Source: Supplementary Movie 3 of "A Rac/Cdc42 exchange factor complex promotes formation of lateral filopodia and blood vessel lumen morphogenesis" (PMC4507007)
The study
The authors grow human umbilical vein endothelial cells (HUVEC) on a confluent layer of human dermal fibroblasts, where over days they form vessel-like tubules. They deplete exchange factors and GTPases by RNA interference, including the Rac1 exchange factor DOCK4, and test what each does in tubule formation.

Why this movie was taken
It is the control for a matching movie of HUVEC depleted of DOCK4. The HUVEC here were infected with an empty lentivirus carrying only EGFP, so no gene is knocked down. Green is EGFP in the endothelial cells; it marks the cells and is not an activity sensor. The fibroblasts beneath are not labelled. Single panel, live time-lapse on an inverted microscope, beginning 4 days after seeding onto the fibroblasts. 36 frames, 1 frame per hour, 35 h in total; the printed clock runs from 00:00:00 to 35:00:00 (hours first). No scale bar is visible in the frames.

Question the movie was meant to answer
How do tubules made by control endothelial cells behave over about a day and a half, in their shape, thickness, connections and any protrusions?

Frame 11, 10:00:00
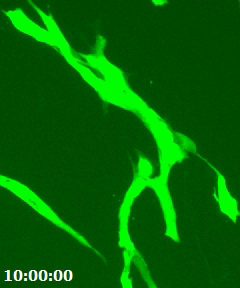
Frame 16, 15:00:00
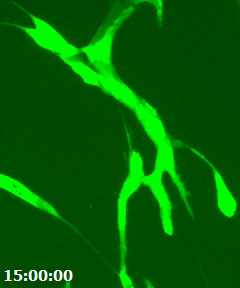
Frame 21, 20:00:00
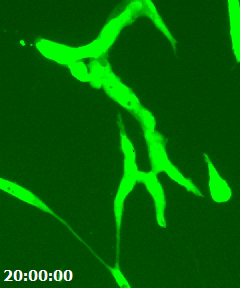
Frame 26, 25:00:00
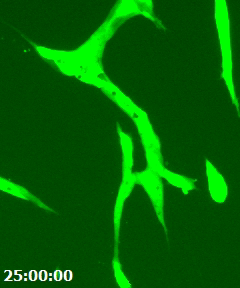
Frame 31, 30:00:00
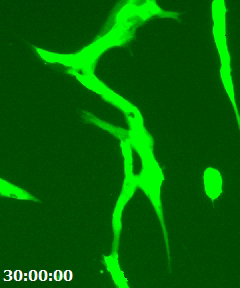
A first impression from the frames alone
Several attachments let go within about two hours across the network, as the tubule turns lumpy. Between about 17 and 20 h the frames show the outer continuation's thread breaking near the tubule, the fork's outer arm pulling in its paired tails and leaving fragments, the central cord's thread to the tubule being lost, a cell at the fork standing out as a rounded body, and the main tubule becoming lumpy. The notes treat these as separate events. My inference is either a shared mechanical release, in which losing peripheral anchorage lets a taut cord slacken, or a culture-wide disturbance that raised contractility. Different parts of the network may be coupled over much of its length.

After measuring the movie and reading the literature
Thread losses, no sign of coordinated network release
In one film of a vessel-like network, two thin attachments broke and a third lapsed briefly between about 16 and 20 hours, but losses are common through the film and nothing measured shows a shared release, although a small burst of three or four would escape the test used.

The tests that would settle this cannot be run: nobody cut a thread, imaged myosin or followed many fields, and with hourly frames of one field a burst of three or four losses would usually escape detection (3-6% power for 3-6 added losses). What follows is absence of support, not disproof.

Human endothelial cells on fibroblasts build cords that keep extending and withdrawing thin processes. The first reader proposed that between 17 and 20 h several attachments let go together as the tubule turned lumpy, hinting at mechanical coupling.

Two of the three attachments did let go. The thread to a teardrop-shaped cell is intact at 18 h and broken at 19 h. The outer arm loses one tail by 17 h and the other by 20 h, and has a tail again at 22 h. The third, from the central cord, only lapses: touching at 17 h, open at 18-20 h, touching again at 21-24 h. A lobe at the fork and a notched outline are seen and fade.

The grouping is weaker. Tip-like losses sum to 13 in the three hours against 9.6 expected, so the stretch is busy, but 6 of 33 windows reach that, and none of 20 scan tests across settings is significant. Area lost is average. Bumpiness rises from 16 to 20 h, but is matched at other hours. Growth continues, with a new branch reaching the teardrop cell just before its older thread breaks.

A taut network should have a straight thread and recoil. This one thread bowed increasingly from 15 to 18 h; the direction survives jittered and fixed endpoints, the size does not. The tubule shifted no more at rupture than at other hours. Tension itself was not measured, and a thread stuck to fibroblasts may curve under load.

A culture disturbance is not seen: background, sharpness and position are steady, and Movie 4's losses do not correlate, though simultaneous imaging is unproven. Breakages are plain in Movie 5. Some 3-6 h windows in Movies 4 and 5 are nominally clustered, uncorrected and at other hours.

The paper describes control tubules as actively remodelling, places days 3-7 in a 'dynamic remodelling' stage, and prints this movie, scoring lasting protrusions and anastomoses only. Retraction and disconnection are described elsewhere. Ordinary turnover of processes is the best reading, about 75%; independence of the events is inferred.

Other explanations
A. Shared mechanical release, about 10%. Predicts a straight thread and recoil at rupture. Against: arc/chord of the teardrop thread rose from 15 to 18 h, 1.01, 1.03, 1.08, 1.14; with endpoints jittered +/-3 px medians are 1.02, 1.04, 1.09, 1.15; with fixed endpoints 1.01, 1.03, 1.07, 1.07. So bowing is robust in direction but its size depends on the endpoints; it was also not steady earlier (1.06 jittered, 1.02 fixed at 14 h). n = 1 thread, and one pinned to fibroblasts can curve under load, so tension is untested. At the rupture interval (18->19 h) patch shifts were <=0.4 px on the two tubule patches and 1.1 px on the fork; other hours reach 2.0 (13->14 h), 1.3 (15->16 h) and 1.6 px (22->23 h). Hourly frames could miss fast recoil. For: the bumpy outline around 19-20 h.
B. Culture-wide disturbance, about 7%. Against: steady background, sharpness and registration; growth continues; Movie 4's losses do not correlate (r = 0.08, p = 0.43). Not excluded: Movie 4's largest count at the first setting is 16-19 h (p = 0.38), near this window; simultaneous imaging is not established; medium was replenished every 2 days and the time is not given.
C. A dividing or dying cell at the fork, about 8%. The lobe flattened within 4 h; there is no nuclear marker, so it is untested, and it would not explain the distant events.

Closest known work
Nearest: PMC4507007 (source, passages and figures opened): same movie, active remodelling described; detachments not counted. What is left beyond it is only the timing of a few individual losses.
PMC6240100 (passages opened): in PI3K-inhibited zebrafish, new contacts form and then retract or disconnect, tied to contractility. Same: contact made then lost. Differs: drug, in vivo, no synchrony.
PMC10059686 (passages opened): HUVEC bead sprouts over 60 h; control sprouts retract little, SUN1-depleted ones more. Same cell type and live scoring. Differs: 3D gel, and its control retraction is lower than the thread loss here, though it scores whole sprouts.
PMC3795766 (passages opened): zebrafish vessel pruning, with cell rearrangement to a single contact point before detachment. Differs: perfused vessel, cell death, flow.
PMC9424768 (opening only): long-range mechanical communication in smooth muscle cells on Matrigel; makes coupling plausible, does not show it here.

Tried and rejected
Whole-tubule width tracing included junctions; replaced by the middle segment. Component counting for the left thread was uninformative. Cross-movie correlation found nothing. Under-dispersion claim tested and dropped. Corrected on re-check: hour labels of the patch shifts, the positive-control count, and the weight put on the scan test given its power. Loss counts include cell movement and debris, so they are an index. Searches in checks gave mostly irrelevant papers; no match there means little.

